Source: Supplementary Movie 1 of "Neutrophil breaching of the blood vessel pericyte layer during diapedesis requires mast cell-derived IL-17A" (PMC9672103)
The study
The authors use confocal intravital microscopy of the cremaster muscle in living, anaesthetised mice to follow neutrophils through the walls of inflamed venules, and ask whether mast cells beside the vessels influence this.

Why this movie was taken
It is part of the basic description in mice that have mast cells. It shows one post-capillary venule, filmed from 2 h after local injection of TNF (300 ng), in a LysM-EGFP-ki; α-SMA-RFPcherry-Tg mouse. Green: neutrophils (bright GFP; tissue macrophages can be dimly GFP-positive). Magenta: pericytes and smooth muscle cells (RFP). Dark blue: endothelial cell junctions (injected anti-CD31 antibody). Light blue/cyan: mast cells (injected anti-CD117 antibody). Single panel opening with a title card; luminal and interstitial views are shown, and not every colour is displayed throughout. TEM means transendothelial migration. In the annotated part, circles mark TEM sites: white, less than 20 µm from a perivascular mast cell; yellow, more than 20 µm. The printed clock runs from 0:00:00 to 0:20:00 (read as 20 min). Scale bar 50 µm.

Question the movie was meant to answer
Where along the venule do neutrophils cross the endothelium, and is there any relation between these sites and the positions of mast cells?

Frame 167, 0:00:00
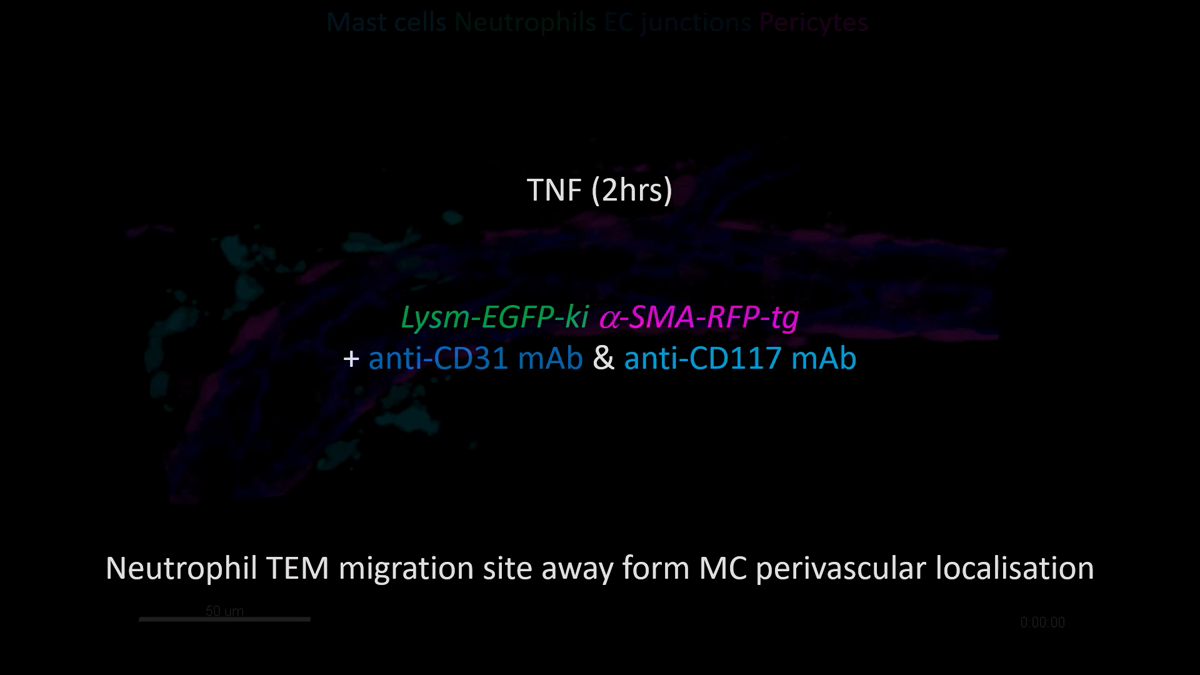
A post-capillary venule in the cremaster is the main site where neutrophils leave the blood. Its wall has an endothelial lining, seen here as a CD31 junctional network, with α-SMA-RFP pericytes outside it; a basement membrane, unlabelled, lies between them. In inflamed venules generally, TNF makes the endothelium display selectins, ICAM-1 and chemokines, so that neutrophils slow, adhere, crawl along the lumen and squeeze through, mostly between endothelial cells, before passing gaps between pericytes. Mast cells, marked by CD117, sit in the surrounding tissue and store TNF, proteases and histamine, so they could plausibly create local exit points. The experiment asks whether crossings cluster near them.

Under the fading title card, the junctions form a continuous meshwork along a curved vessel with what looks like a side branch, and pericytes appear mainly along its edges, where the wall is seen side-on. Mast cells flank the curved part on both sides, some right against the wall, while the straighter stretch has few or none. That uneven layout gives the venule a built-in comparison. The card announces crossing away from mast cells, but no neutrophils can be made out yet, so this frame shows only the starting anatomy, about 2 h into the TNF response.

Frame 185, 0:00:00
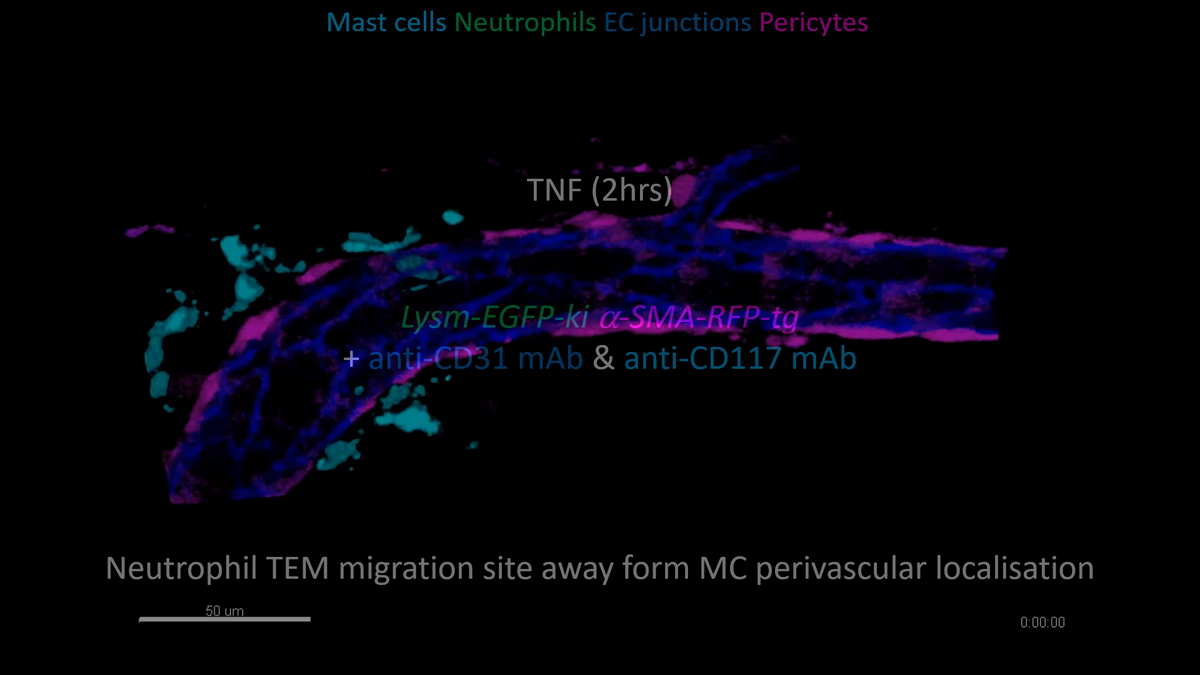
The venule has not changed: the clock still reads zero and the brighter cells reflect only the title's fade. The clearer view does settle the layout. A side branch, lined by its own CD31 junctions, joins the straighter stretch, confirming the earlier tentative reading. Endothelial borders run mostly along the vessel, as expected of cells aligned with flow. Pericytes form a discontinuous sleeve, strong along the edges and patchy across the face; weakly labelled stretches there need not be true gaps.

Mast cells lie within roughly 20 µm of the curved wall, and one overlaps it in this projection, whereas most of the straight stretch lies much farther from any labelled mast cell. If local mast-cell signals set exit points, crossings should favour the bend. No neutrophils are visible; after 2 h of TNF that probably means their channel is not yet displayed, rather than that the venule is empty.

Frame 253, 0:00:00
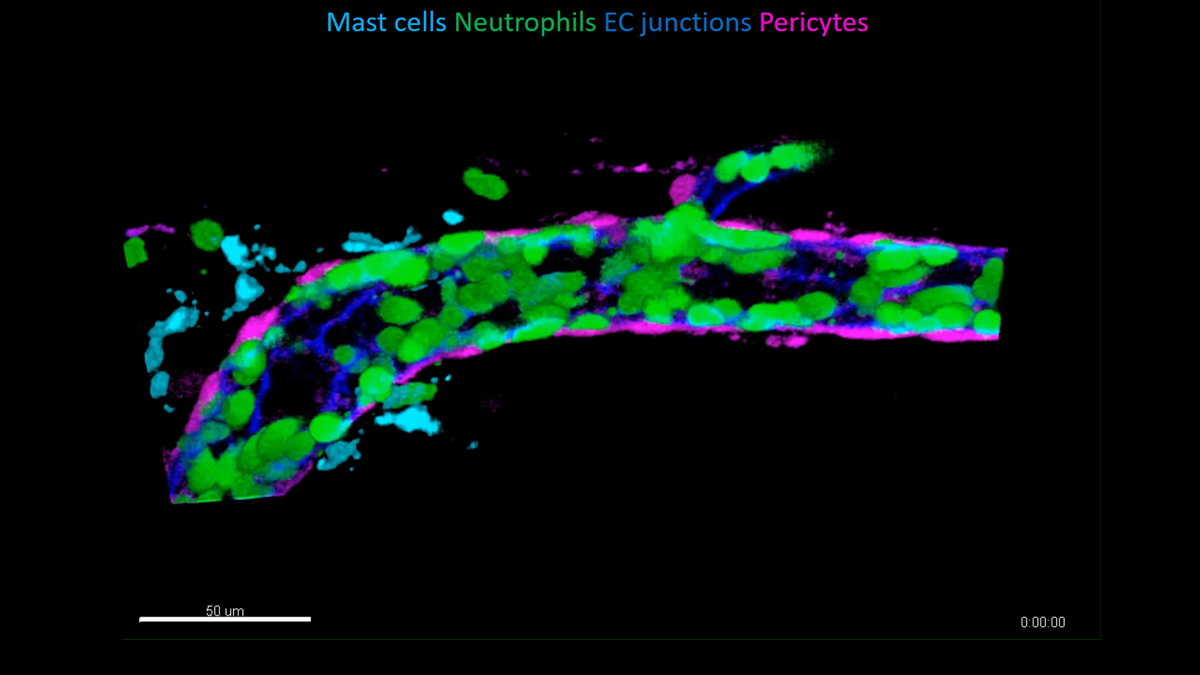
The venule is already in full adhesive response: with their channel now displayed, neutrophils line the whole segment, including the bend, the straight stretch and the side branch. This confirms the earlier guess that they were hidden; the clock is still at zero, so none has just arrived. Most lie within the wall outline, rounded or elongated against the CD31-labelled endothelium, and they crowd at the branch mouth. TNF has probably activated the endothelium all along the vessel, since adhesion is not confined to the mast-cell-rich bend. Altered flow might help trap cells at the branch.

Only a few GFP-positive cells lie outside: one above the vessel, two beyond the outer bend and one apparently against the inner bend beside a mast cell. Some of the dimmer ones could be macrophages, and neutrophils crawl after exit, so their positions do not reveal where they crossed. Abundant luminal cells and few outside suggest that crossing, rather than adhesion, is the limiting step here.

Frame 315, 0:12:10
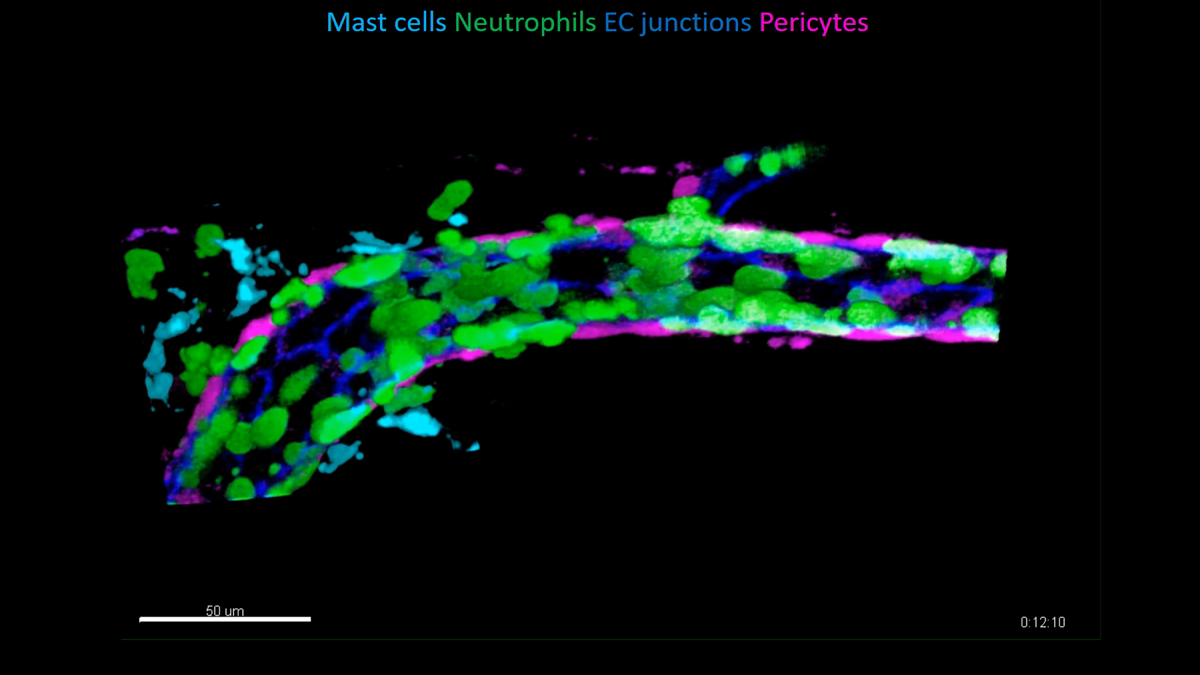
Neutrophils have begun to get through the whole wall, most clearly at the mast-cell-rich bend. On the outer side, a small GFP-positive bulge appears beyond the pericytes by about 5 min and has become a lobed cluster by 12 min, lying between the wall and mast cells roughly 10-15 µm away. Higher on the bend, another cell pushes into a break in the pericyte sleeve. Smaller bulges also appear on both edges farther along, nearer 30 µm from labelled mast cells, so exit may not be confined to the bend. Pericyte exits need not mark TEM sites, because neutrophils in inflamed venules can crawl between endothelium and pericytes first (PMC6303217).

Luminal neutrophils rearrange over a stable CD31 network and still crowd the vessel, supporting crossing as the slow step. The interstitial cell above moves toward a small mast cell, changing shape as an amoeboid neutrophil would; the dim cell at the inner bend barely moves, making a macrophage more plausible. Pale speckling on the straight stretch is probably a display effect, not activation.

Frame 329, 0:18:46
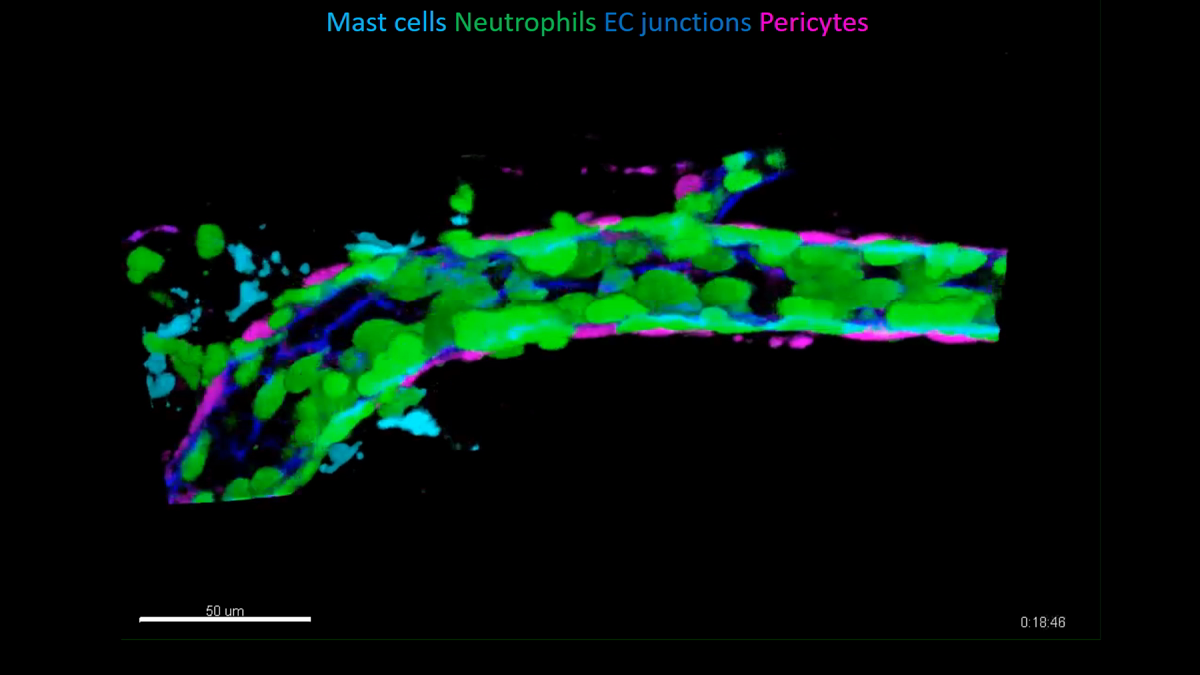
Neutrophils that had come through the outer side of the bend now move off into the tissue, while those on the straight stretch stay held at the wall. The cluster outside the pericytes stays compact until about 15 min; by 16 min its outer end has reached the mast cells, and by 19 min it is a chain running from a break in the pericyte sleeve to between them. Several cells have probably shared this gap, as neutrophils do in other inflamed venules, where pericyte gaps open during passage (PMC3448630), and interstitial chemoattractants may draw them on; a mast-cell source is possible but not shown. This strengthens the case for a preferred exit here, though not for where the endothelium was crossed.

Bulges along both edges of the straight stretch persist without detaching, so they are not yet completed exits. The neutrophil above the vessel keeps reshaping but lingers beside its small mast cell. Mast cell outlines hardly change, but CD117 labelling would not report mediator release. Neutrophils still line the venule over a largely continuous CD31 network, so luminal supply remains ample.

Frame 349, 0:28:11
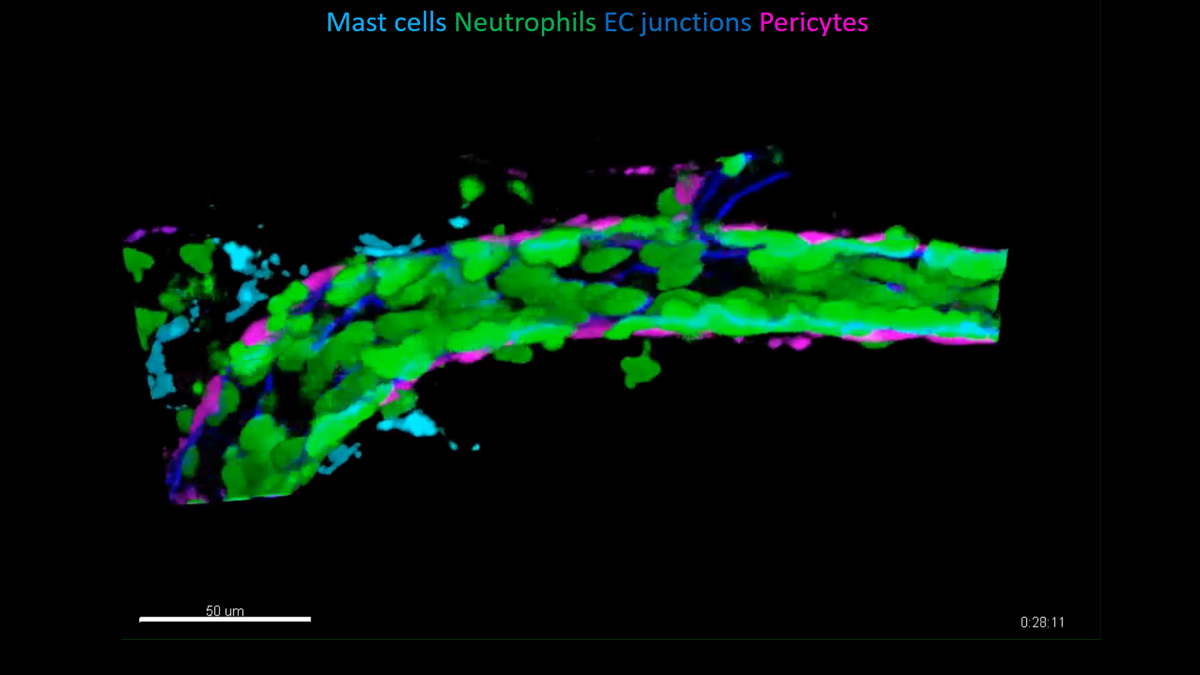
Neutrophils now come through the wall of the straight stretch too, so passage is not confined to the mast-cell-rich bend. On its lower side, a neutrophil bulges beyond the pericytes at about 24 min, flattens back by 26 min and pushes out again at 27 min; by 28 min a lobed body hangs in the tissue by a thin stalk, more than 50 µm from any labelled mast cell. It is probably one cell, with the stalk its rear still held at the wall. On the opposite side, a second interstitial neutrophil appears by 26 min where an earlier bulge has disappeared; it may have come from there, about 30 µm from the small mast cell. Bulges on this stretch were therefore slow or stalled exits, not failed ones, and a local mast-cell signal is not strictly needed for breaching the wall. Pericyte gaps or endothelial chemokines may guide these cells, although neither exit fixes the TEM site.

At the bend, the chain breaks up as its cells disperse among the mast cells, suggesting a burst rather than steady outflow. Luminal neutrophils refill the bend's lower end while the side branch thins out.

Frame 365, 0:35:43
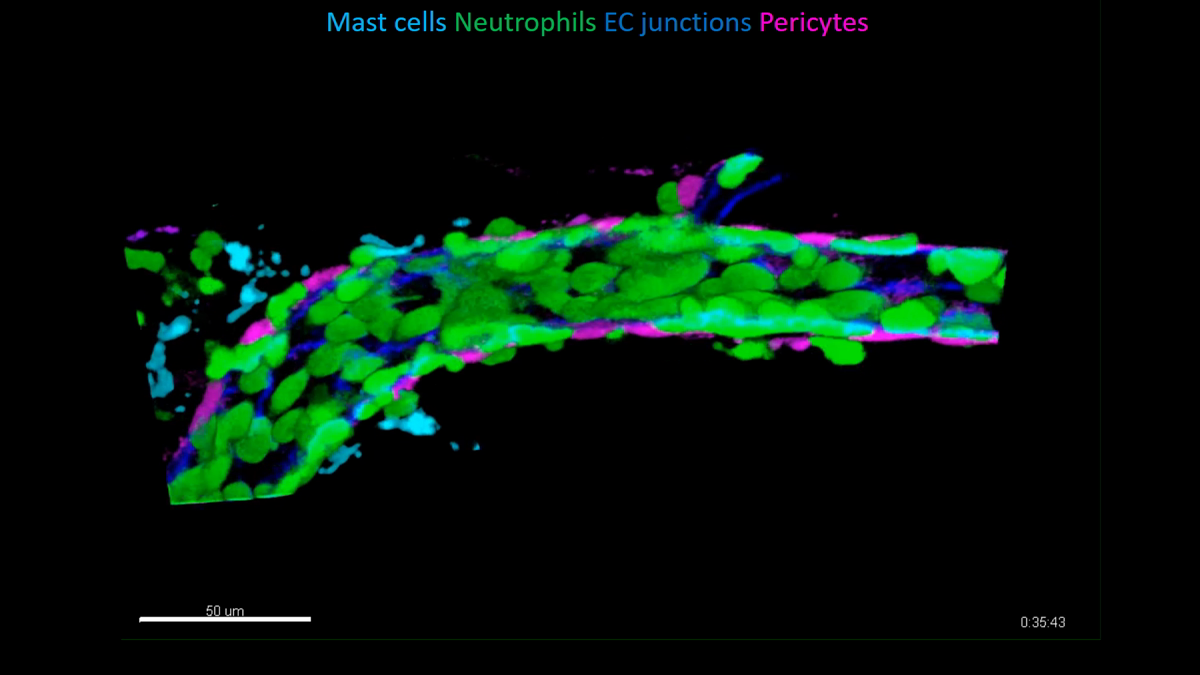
Neutrophils that breach the wall on the straight stretch stay with the vessel instead of heading into the tissue. The stalked cell below it loses its stalk by about 30 min, then rounds back to the wall and appears to crawl along the outside of the pericytes, moving farther from the bend and fastest in the last two minutes. Farther along, another neutrophil bulges out by 29 min, extends into the tissue at 34 min, then settles against the wall. Pericyte-bound chemokines or matrix may hold them there. Both are more than 50 µm from labelled mast cells, strengthening the case for mast-cell-independent breaching.

Exits also start near a mast cell: bulges form by 32-34 min near the small one. At the inner bend, by contrast, the GFP-positive cell between pericyte and mast cell is the one present from the start; it has only rounded up in place, so it is no new exit and may be a macrophage. The two interstitial neutrophils above vanish together as the pericyte signal there fades, and stay away when that signal returns, so they have probably left the imaged volume. Luminal cells repopulate the bend and a larger neutrophil occupies the side branch, so supply continues.

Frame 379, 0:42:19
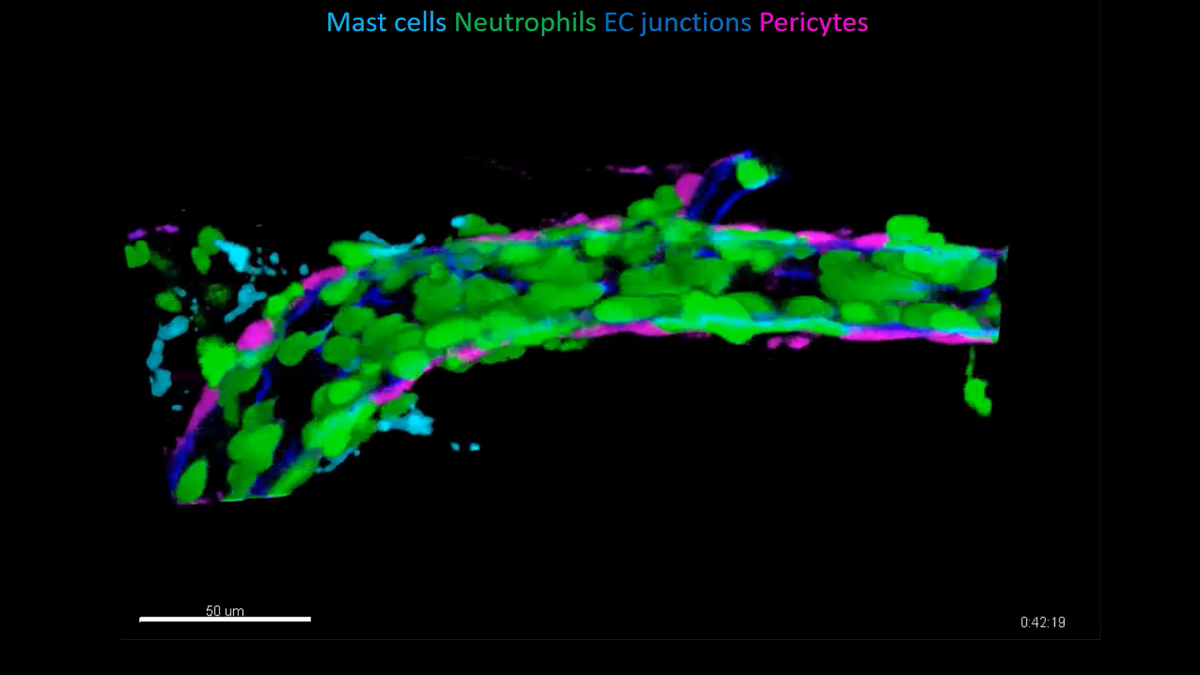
Neutrophils leaving the straight stretch can now enter the tissue, correcting my earlier claim that they stay with the vessel. A bulge at the far end of its lower side at about 37 min grows, pulls clear as a teardrop by 39 min, and by 42 min lies roughly 15-20 µm out, with a thin tail pointing back toward the wall. Such a tail probably marks a rear still adhering to matrix or caught in the exit gap. The nearest labelled mast cell is over 100 µm away, so neither breaching nor departure needs one close by.

On the opposite side, another neutrophil emerges beyond the pericytes and enlarges, but stays attached. The two former wall-huggers are gone; they may have crawled out of the volume or been lost below detection.

An exit also begins among mast cells. At the inner bend, a small bulge appears beyond the wall beside the wall-hugging mast cell at 37-38 min and has become a larger, ragged cell by 42 min. Elsewhere at the bend, a neutrophil outside the wall shifts until it touches or overlaps the small mast cell, while the cells plugging the outer pericyte break persist. Mast cells may therefore influence local crawling without controlling wall exit. The side branch empties, then a neutrophil reappears, so traffic there continues.

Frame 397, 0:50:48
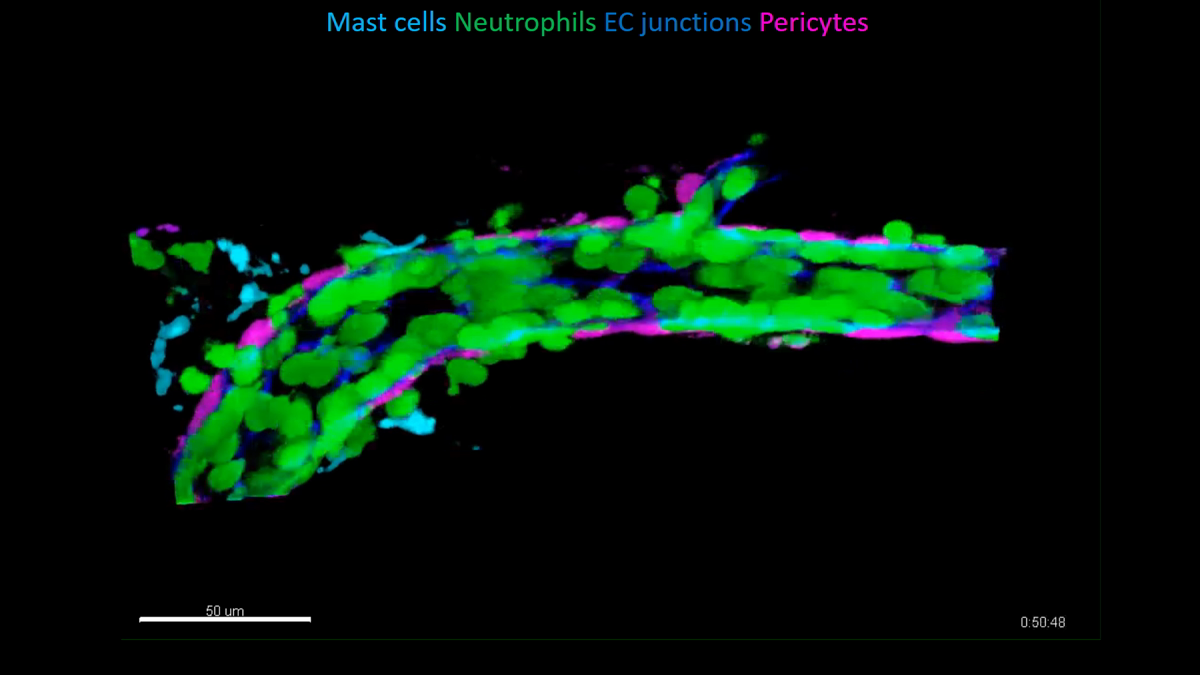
Neutrophils are outside the wall on both stretches, with fresh activity beside mast cells. On the inner side of the bend, the ragged cell by the wall-hugging mast cell stays outside the wall, while a new neutrophil bulges out at about 46 min where the straight stretch begins and by 51 min is a larger cell with a thin process, about 10-15 µm from the nearer mast cell. The rounded cell between pericyte and that mast cell is not new: it has occupied the same place since time zero, which fits a tissue macrophage or a retained neutrophil better than an exit in progress. At the outer pericyte break, a rounded neutrophil separates by 51 min, so my earlier "burst" was only a pause: this gap is reused, perhaps because earlier passage loosened it or local guidance persists.

Mast-cell proximity still does not hold neutrophils. The one touching the small mast cell moves away along the outside of the wall, and another pulls clear near the side branch. On the lower straight side, a neutrophil bulges at 45 min, reaches out by 47 min, then settles back. The teardrop cell shrinks steadily and disappears, probably crawling out of the imaged volume. None of these exits shows where the endothelium itself was crossed.

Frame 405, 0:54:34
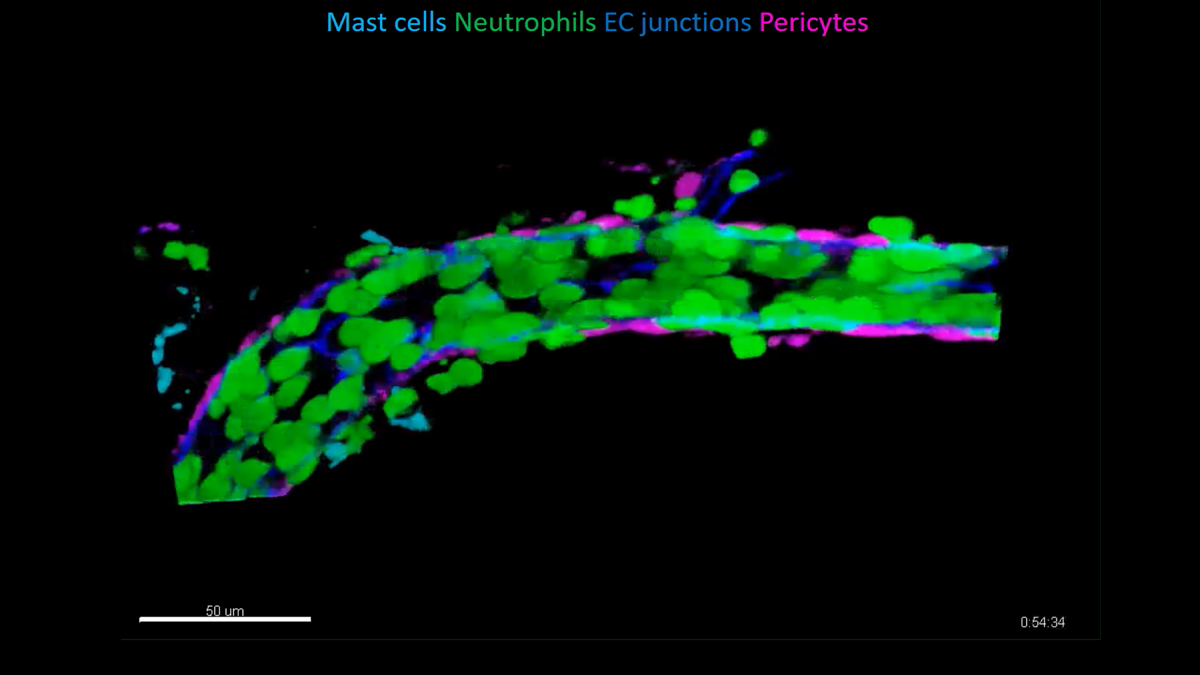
The venule keeps releasing neutrophils far from mast cells. On the lower straight side, a neutrophil that is only a slight bulge at about 52.5 min becomes a rounded body beyond the pericytes by 54.5 min, some 80-90 µm from the nearest labelled mast cell. Near the far end of the opposite side, another enlarges and becomes lobed but stays attached.

On the inner bend, the neutrophil with the thin process first rounds up, then stretches along the wall toward the mast cell, where the long-standing GFP-positive cell still sits in place. The cell that had pulled clear near the side branch settles back against the wall, so departure can reverse.

At the outer bend, the exit-site neutrophils and several mast cells disappear within the last minute while pericyte signal weakens. A shift in imaging depth explains this joint loss better than migration or degranulation, so it does not show that the outlet closed. At the inner bend the same shift leaves the ragged cell in clear view beside the wall-hugging mast cell, so it is still outside the wall there.

